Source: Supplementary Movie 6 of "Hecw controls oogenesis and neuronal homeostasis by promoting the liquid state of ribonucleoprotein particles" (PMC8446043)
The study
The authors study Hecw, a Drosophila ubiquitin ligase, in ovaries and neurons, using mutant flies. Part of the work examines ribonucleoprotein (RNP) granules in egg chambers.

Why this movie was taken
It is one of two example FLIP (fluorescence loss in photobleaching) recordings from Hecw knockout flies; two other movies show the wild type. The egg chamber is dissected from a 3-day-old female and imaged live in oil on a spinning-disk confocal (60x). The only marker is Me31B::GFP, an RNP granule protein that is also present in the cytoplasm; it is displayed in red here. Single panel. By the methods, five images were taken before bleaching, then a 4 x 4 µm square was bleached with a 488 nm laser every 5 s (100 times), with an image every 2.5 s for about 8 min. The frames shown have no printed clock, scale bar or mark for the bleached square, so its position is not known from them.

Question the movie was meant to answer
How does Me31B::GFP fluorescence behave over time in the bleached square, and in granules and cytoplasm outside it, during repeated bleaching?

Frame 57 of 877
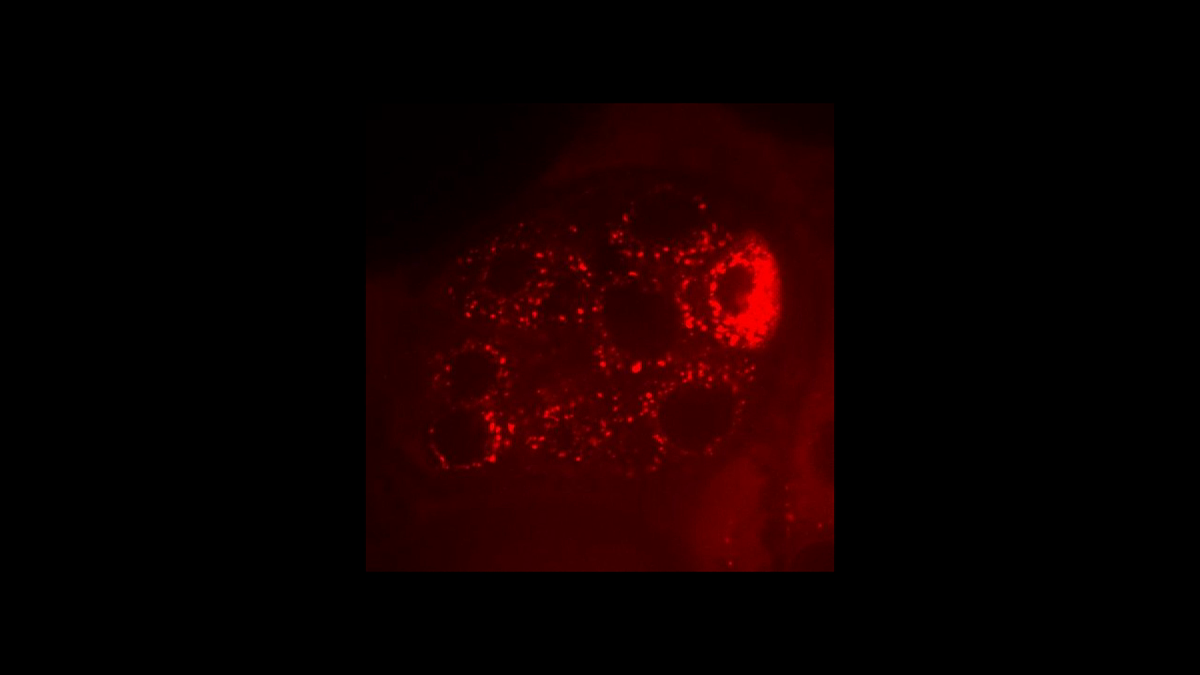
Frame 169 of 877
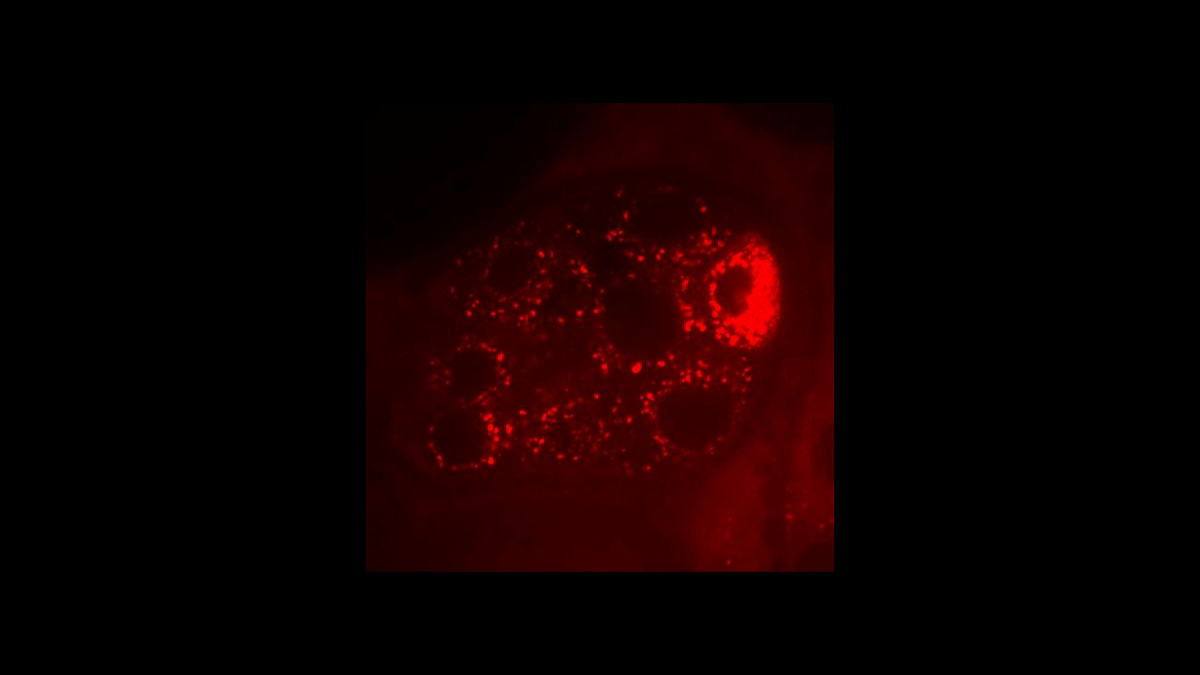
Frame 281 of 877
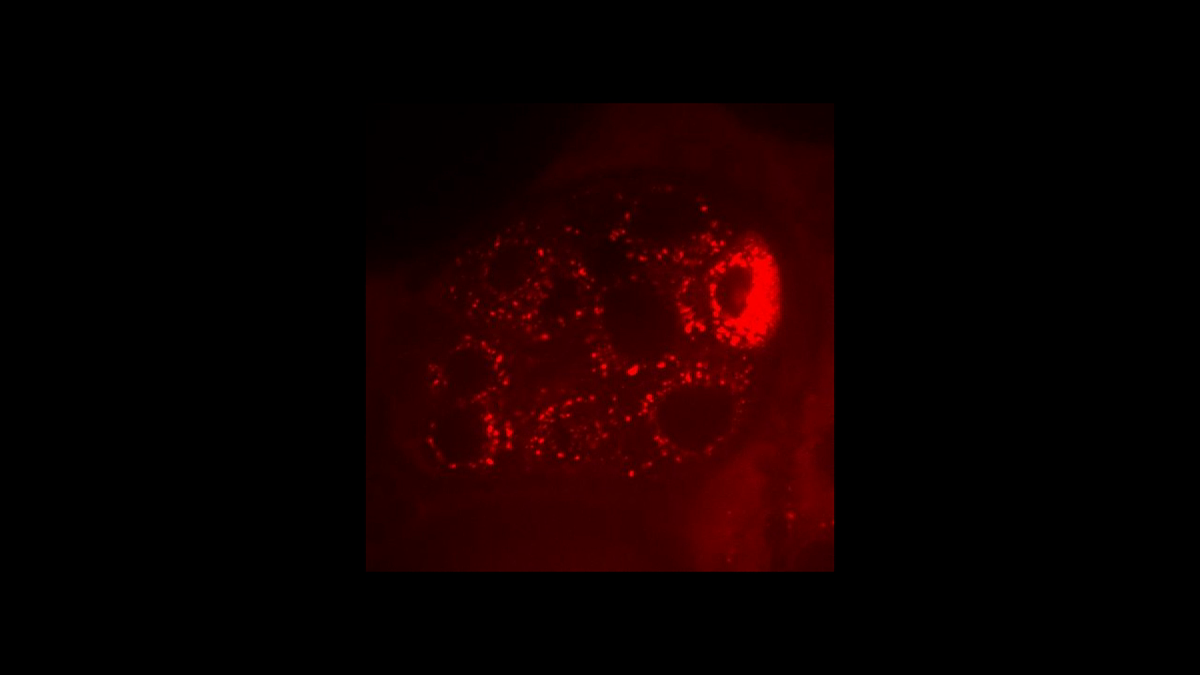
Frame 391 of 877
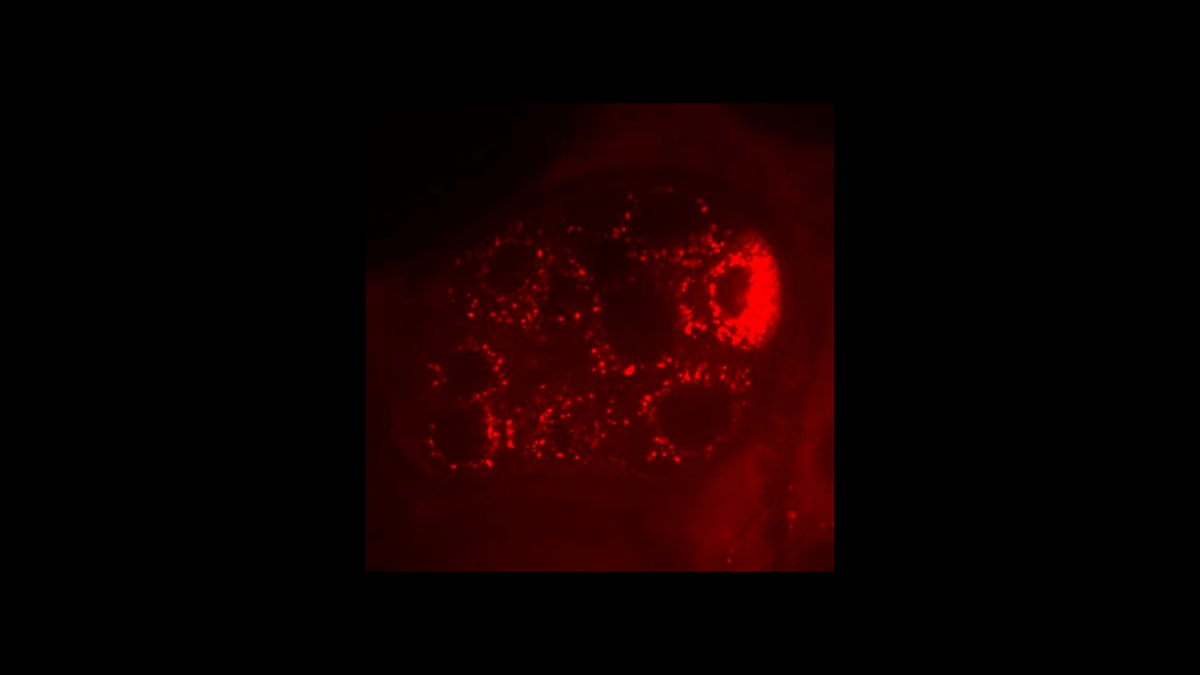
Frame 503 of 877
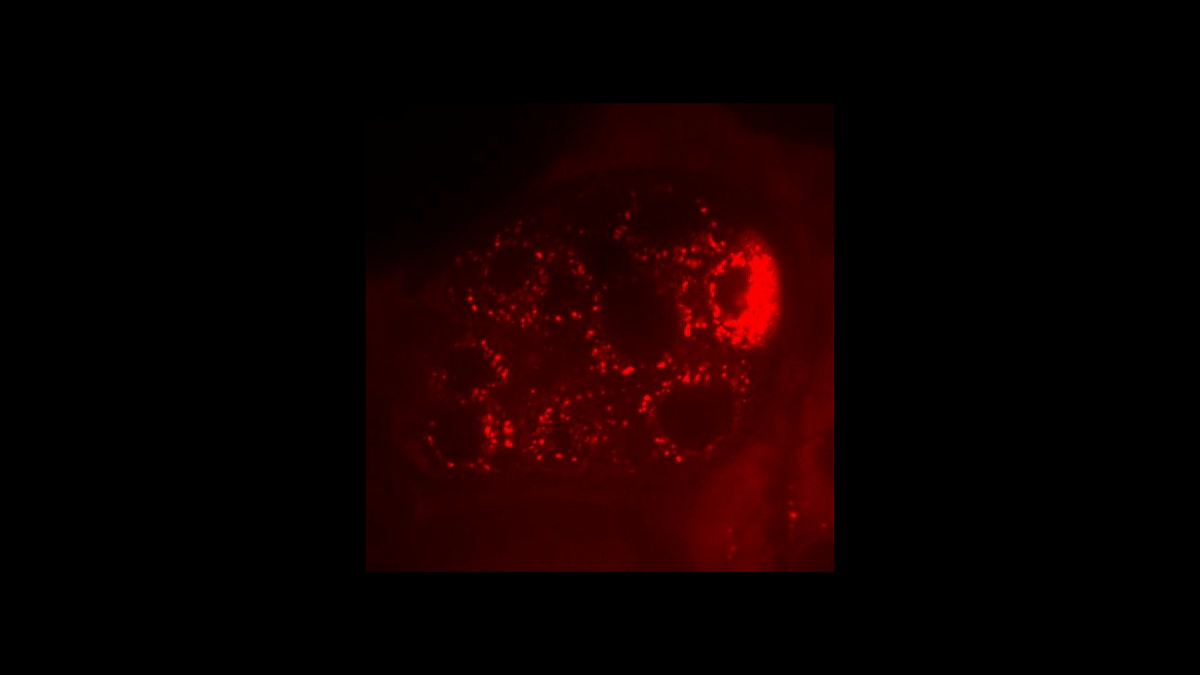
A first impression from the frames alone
Granule Me31B drains after cytosolic Me31B, slowly and in a graded way. Seen: one patch loses a granule and its cytosol abruptly at about frames 21-23 and stays dark. Adjacent cytosol dims first. Granules bordering it then fall, by the earlier notes, to about 85% (frame 169), 65% (281), half (503) and 30% (837-875), with smaller losses farther out. Inference: most Me31B in these knockout granules is exchangeable but leaves slowly, so the soluble and granule pools are kinetically separate. The lag argues against stray bleaching light as the only cause. The movie cannot show that Hecw loss causes the slowness.

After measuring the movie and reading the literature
Granules fade after cytosol during repeated bleaching
When one small spot of a mutant fly egg chamber is bleached again and again, nearby RNA-protein granules lose about half their glow over eight minutes, starting a little later than the fluid around them; the paper already plots this, and a brief dimming around the spot after each pulse leaves open that the laser adds some direct loss.

In these egg chambers Me31B::GFP sits in granules and, more dimly, in nurse-cell fluid. The movie repeatedly bleaches one small square. I located it from the pixels: the spot falls from about 105 to 39 grey levels between frames 21 and 23 and stays dark.

The decisive tests cannot be run on these files: pulses on fixed tissue, and whole-granule FRAP. A fit of exchange against direct bleaching did not separate them (11 v 8 of 19 granules).

The core observation is there. Fluid beside the square dims at once, whereas granules keep their full excess in the first images (1.00 v 0.84, n=6). They then fade: within 35 px, 0.85 from frame 173 (n=11), 0.56 from 495 (n=10), 0.48 at the end (n=7). Loss is graded and absent beyond about 75 px. Two corrections: tracked granules end nearer half than 30%, and the lag here is modest, about 0.1, and gone by frame 319. Across four FLIP movies cytosol leads early in all, but the lead is strong and lasting only in the second knockout and marginal in one wild type, so lag as such is not a mutant feature.

Slow exchange is plausible and is the authors' reading; I give about 75%. But the lag does not argue strongly against stray light, since about 0.7% permanent loss per pulse would also halve a granule slowly. After each pulse the field round the spot dims and recovers, in four of four movies and never before bleaching. In both knockout movies sharp granule signal at 22-60 px dips by more than haze can leak into the measure: diffuse dimming of 6% injected into unbleached-parity images leaks about 1%. Beyond 60 px, and in wild type at some distances, this is not separable from noise or leakage.

Measurements cut both ways. Against exchange: at fixed distance, granule loss in this movie does not follow local cytosol. Against direct light: granules that dip more do not lose more (three of three movies testable). Sheath outside the chamber loses about 12% relative to far tissue, so some permanent effect or haze reaches there. The dip's mechanism is untested; reversible GFP darkening fits its speed but not its late growth.

The paper already plots the finding: Fig. 6b-d, 130 s v 420 s in the text, distance dependence in Supplementary Fig. 6, and equal cytoplasmic diffusion in Supplementary Fig. 5. Independent work finds little whole-granule recovery of Me31B in wild-type oogenesis, which makes the fixed-tissue control worth doing. Low interest as a discovery.

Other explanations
1. Direct bleaching of granules by light outside the square is the main cause, about 15%. For: each image after a pulse is dimmer than the next, absent before bleaching, graded from the spot, in 4 of 4 movies. Sharp granule signal dips at 22-35 px in 4 of 4 movies (5.6, 6.2, 9.5, 8.9%). Injecting a 6% dip into diffuse signal alone leaks only about 1% into this measure, so in the two KO movies the 22-60 px granule dip is more than haze. About 0.7% permanent loss per pulse would halve a granule in 97 pulses and look delayed, so the lag does not exclude it. Sheath outside the egg chamber dips 3.9% and keeps 0.97 while far tissue rises to 1.10, about 12% relative loss. Against: granules that dip more do not lose more at the same distance (partial r -0.10, p=0.49, n=50; 0.14, p=0.30, n=64; 0.09, p=0.72, n=18). Limits: beyond 60 px the granule dip is 0.8-1.4% in KO, not separable from leakage, and not significant in WT (2 of 2); WT4 at 35-60 px is unusable (uninjected baseline 7.4%).
2. The dip's cause is itself untested. Reversible GFP darkening fits its speed (diffusion at 0.24 um2/s covers about 1.5 um in 2.5 s), but the fractional granule dip grows late (KO6 22-35 px, 5.6 to 10.5%), which simple switching does not predict; sheath and nuclei can include haze. A uniform camera or laser dip is unlikely, as the dip is graded.
3. Drift, focus, movement or acquisition bleaching as main cause, under 5%: far granules stay at 1.01-1.04.

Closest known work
Nearest: PMC8446043 (source, opened, passages): same movie, same three measurements and conclusion, 18 samples per genotype with WT. Nothing in the main observation is left as new; only the post-pulse dip is extra.
PMC8555633 (opened, passages): whole-granule FRAP of Me31B shows little or no recovery in mature oocytes, with similar results stated for earlier stages. Same protein; wild type and more arrested than the source's wild type.
PMC9120078 (opened, passages): Me31B-GFP recovers in seconds in brain granules; other cell type.
PMC4169462 (opened, passages): reversible GFP photoswitching over seconds as a FRAP artefact; same kind as one reading of the dip, not egg chambers or FLIP.
PMC3557157, PMC9269098: quantitative FLIP, search abstracts only.

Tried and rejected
Summed shells as the granule measure (granules move). Exchange v direct-bleach fits: not discriminating. Partial correlation with cytosol at fixed distance: null in KO6, 1 of 4 times in KO7. Per-granule dip v loss: null in 3 of 3 movies. High-pass granule dip beyond 60 px: not separable from diffuse leakage. WT v KO dip comparison: withdrawn after the injection test. Sheath loss is about 12% relative to far tissue, not the 3% implied in my first draft.

